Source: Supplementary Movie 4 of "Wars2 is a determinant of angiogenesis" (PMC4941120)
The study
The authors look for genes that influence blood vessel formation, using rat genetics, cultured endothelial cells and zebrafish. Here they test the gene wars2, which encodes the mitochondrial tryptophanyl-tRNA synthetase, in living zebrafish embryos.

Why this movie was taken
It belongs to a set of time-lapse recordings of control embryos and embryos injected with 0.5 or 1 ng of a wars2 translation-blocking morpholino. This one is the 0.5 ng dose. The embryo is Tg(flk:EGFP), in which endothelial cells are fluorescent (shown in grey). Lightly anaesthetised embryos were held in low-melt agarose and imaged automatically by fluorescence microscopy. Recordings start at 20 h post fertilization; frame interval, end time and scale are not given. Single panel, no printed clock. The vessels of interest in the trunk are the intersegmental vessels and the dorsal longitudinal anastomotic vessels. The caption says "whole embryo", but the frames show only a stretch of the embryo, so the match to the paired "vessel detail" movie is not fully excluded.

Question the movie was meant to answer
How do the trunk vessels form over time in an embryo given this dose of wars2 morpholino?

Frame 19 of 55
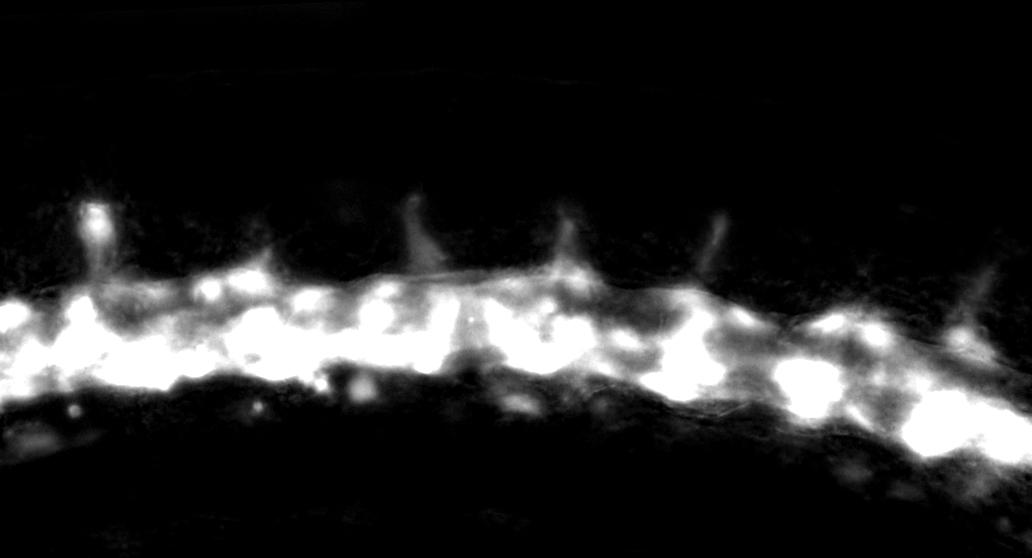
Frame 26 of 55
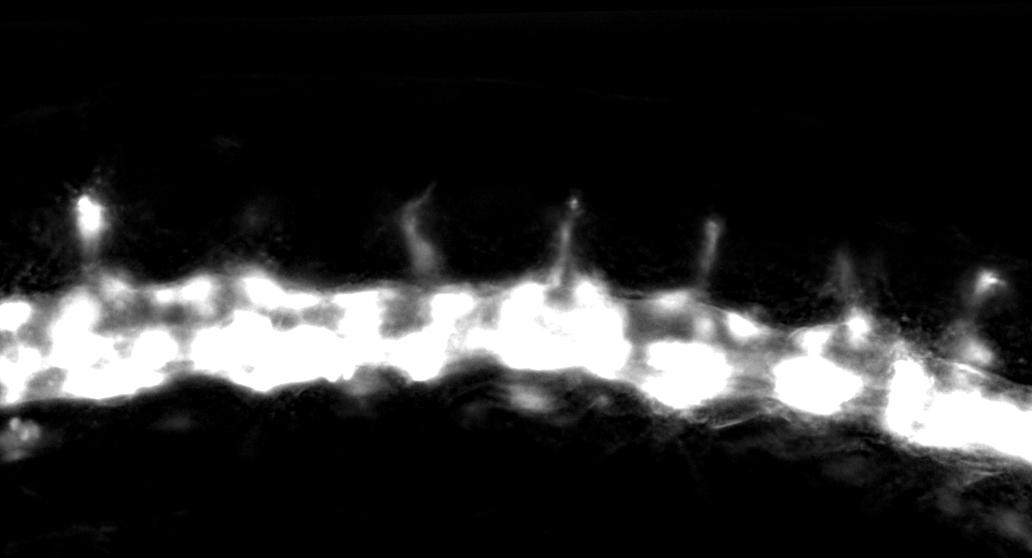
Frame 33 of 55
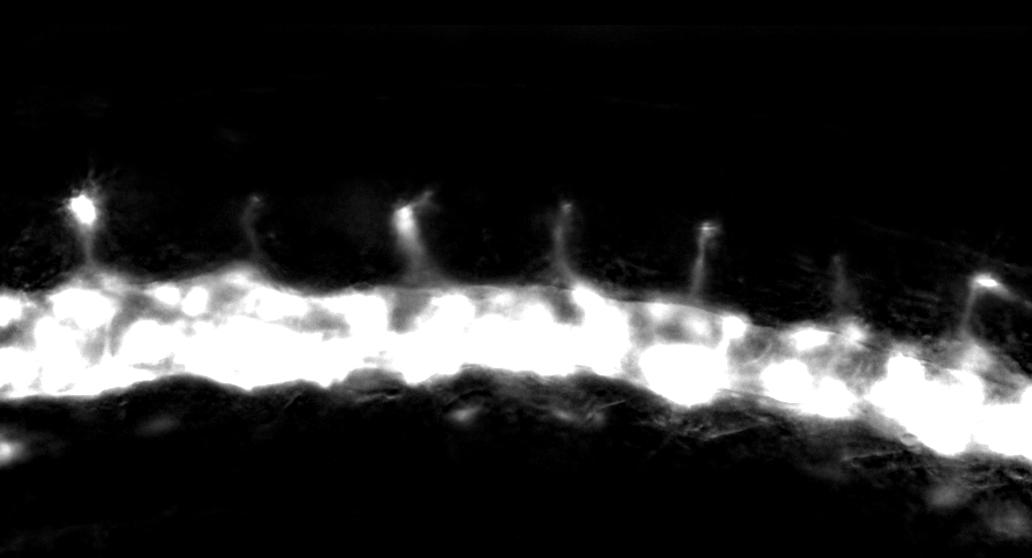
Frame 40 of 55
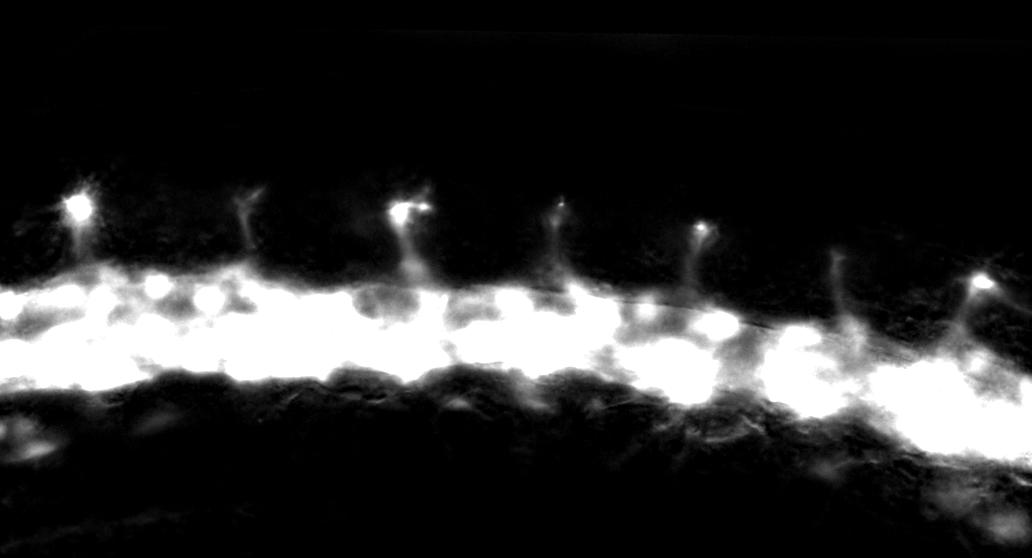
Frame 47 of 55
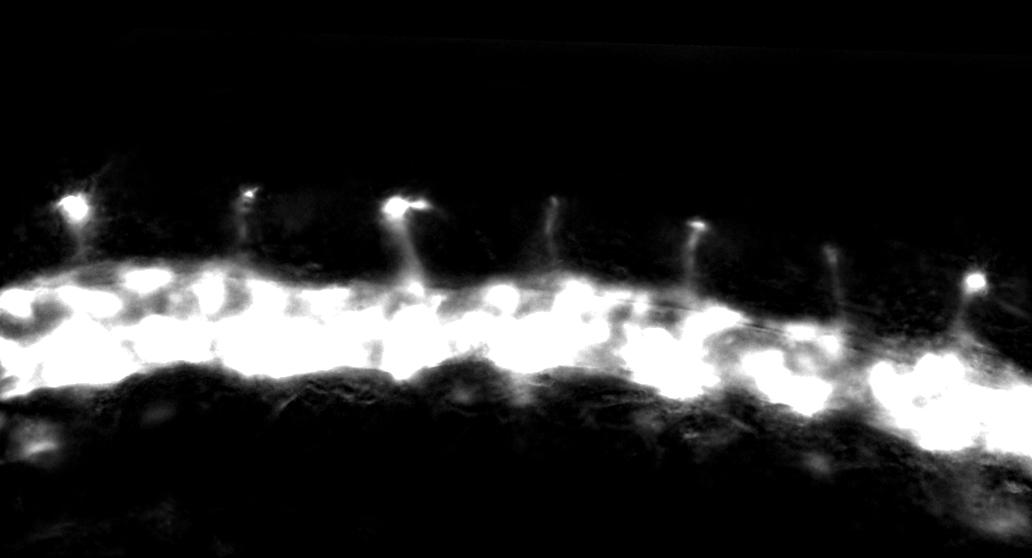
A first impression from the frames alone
Sprouts that start at very different times stop at nearly the same distance from the cord. Frames show the first sprout leaving by about frame 9, the sixth by about 24-26 and the second by about 30-33. All end at a similar distance above the curved cord, and the late ones rise to the level of the early ones and then stop. Inference: a general slowdown or energy exhaustion acting at one moment should leave late sprouts shorter. A shared limit points to a positional checkpoint, such as the horizontal myoseptum, a repulsive cue or loss of a dorsal attractant, or to a fixed maximum reach of one cell. The defect may therefore be failure to pass a checkpoint rather than slow growth.

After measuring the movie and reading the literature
Stalled vessel sprouts stop at similar heights
In this one wars2-knockdown embryo, all seven visible trunk vessel sprouts rise at different times but stop at similar heights, which may be a normal mid-trunk pause that is not released, though plain developmental delay is not excluded.

What cannot be tested comes first. No muscle boundary, nuclear marker, transplant or scale is available, and only two morphant embryos are filmed. A checkpoint, a one-cell reach and plain delay therefore cannot be separated here.

What is seen: the vessels between the somites normally climb from the aorta to the roof of the trunk. In this embryo 7 of 7 visible sprouts stop part-way, at 86-102 px, with a coefficient of variation of 6-7% at three detection thresholds. They reach three-quarters of that height at frames 8-27. Sprout 2 is the last at every threshold; sprout 6 is late at only two of three. Sprout 2 is partly out of focus when it appears, later sprouts tend to end slightly lower (p=0.10, n=7), and all seven heights slip by 2-13 px near the end at the two lower thresholds. The whole view of the same embryo shows a looser agreement, 15% at frame 50.

The control gives a reference. Five of six sprouts slow at 112-147 px in frames 9-13 and all five advance later. The morphant sprouts stop lower than this, without overlap, and median height in its longer recording does not rise from frame 30 to 65. My reading is a prolonged stay at or below the normal pause, while tips continue to make hooks and filopodia. This fits staggered arrival better than exhaustion at one moment. It is not proof of a positional checkpoint: the second morphant has 3 of 6 sprouts levelling at 120-135 px and three standing above. Delay in a sick embryo remains a serious rival, since most vessels in the paper's 48-50 hpf images are complete at both doses, and defects of the whole body grow with dose.

A by-product matters to users of the data. This movie matches the embryo of Movie 6, labelled 1.0 ng (0.51, refined 0.71; others 0.15), and Movie 3 matches Movie 5, which is a whole view although labelled vessel detail (0.57 against 0.11-0.14). Movies 4 and 5 are probably exchanged, so the dose here is probably 1 ng.

The paper reports delayed or absent elongation and counts defects, without heights over time. Stalling at mid-somite is known from nr2f1b morphants and short vessels from fars2. What remains new is the time course in wars2: a small, ordinary addition.

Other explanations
1. General developmental delay or a sick embryo, sprouts held at the stage of the pause. For: short, curled embryo with fading vessels, slight late fall in 7 of 7 tips, most ISVs complete at 48-50 hpf at both doses, dose-dependent body defects at 48 hpf. Against: flat from 30 to 65 in s9 with no resumption; paper says gross morphology is little changed at 24 hpf. About 0.3, overlapping with the best explanation. 
2. Fixed reach of one cell, too few cells per sprout. For: one bright tip body with a thin stalk; reduced cell number accompanies stalling in nr2f1b morphants. Needs a nuclear marker; not testable. About 0.12. 
3. Exhaustion at one moment. Against: sprout 2 is still rising after sprouts 3-5 are flat at all three thresholds. About 0.04, less certain because sprout 2 is partly out of focus. 
4. Focus, mounting or drift artefact. For: a check. Against: tips sharp and turning sideways; nothing dorsal to them in s9. About 0.04.

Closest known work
PMC4647328 (opened), nearest: in nr2f1b morphants ISVs are 'stalled at mid-somite' at 30 hpf, 89% of ISVs (n=400, 40 embryos) against 7% in controls; it also says Notch activation stalls ISV growth mid-somite. Same: mid-trunk stop. Left as new: wars2, live time course, different arrival times ending at similar heights, comparison with a control pause. 
PMC8440837 (opened): fars2 morphants, fewer complete and shorter ISVs at 50 hpf; no pause level or time course in the passages read. 
PMC4941120 (source, opened). 
Search results only, not opened: PMC8412281, PMC5297789, PMC9775176. The normal pause near the horizontal myoseptum is recalled; no opened paper was read for it.

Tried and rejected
Narrow-window tracking failed on s6 sprouts 1-3. Unfiltered registration did not discriminate (all 0.71-0.77); band-passed did. Frame-to-frame clock between detail and whole views failed: best matches 60, 41, 41, 42 for main frames 10, 20, 30, 50, so no interval is claimed. s9 heights over the polynomial edge spread widely, 38-65 px at frame 50; with a local base 44-65 px, still looser than the main movie. 'Decisive comparison' and 'about a dozen frames' in my first draft were too strong and are withdrawn. I also withdraw its '2 of 3 morphant movies', because the movies show only two morphant embryos.

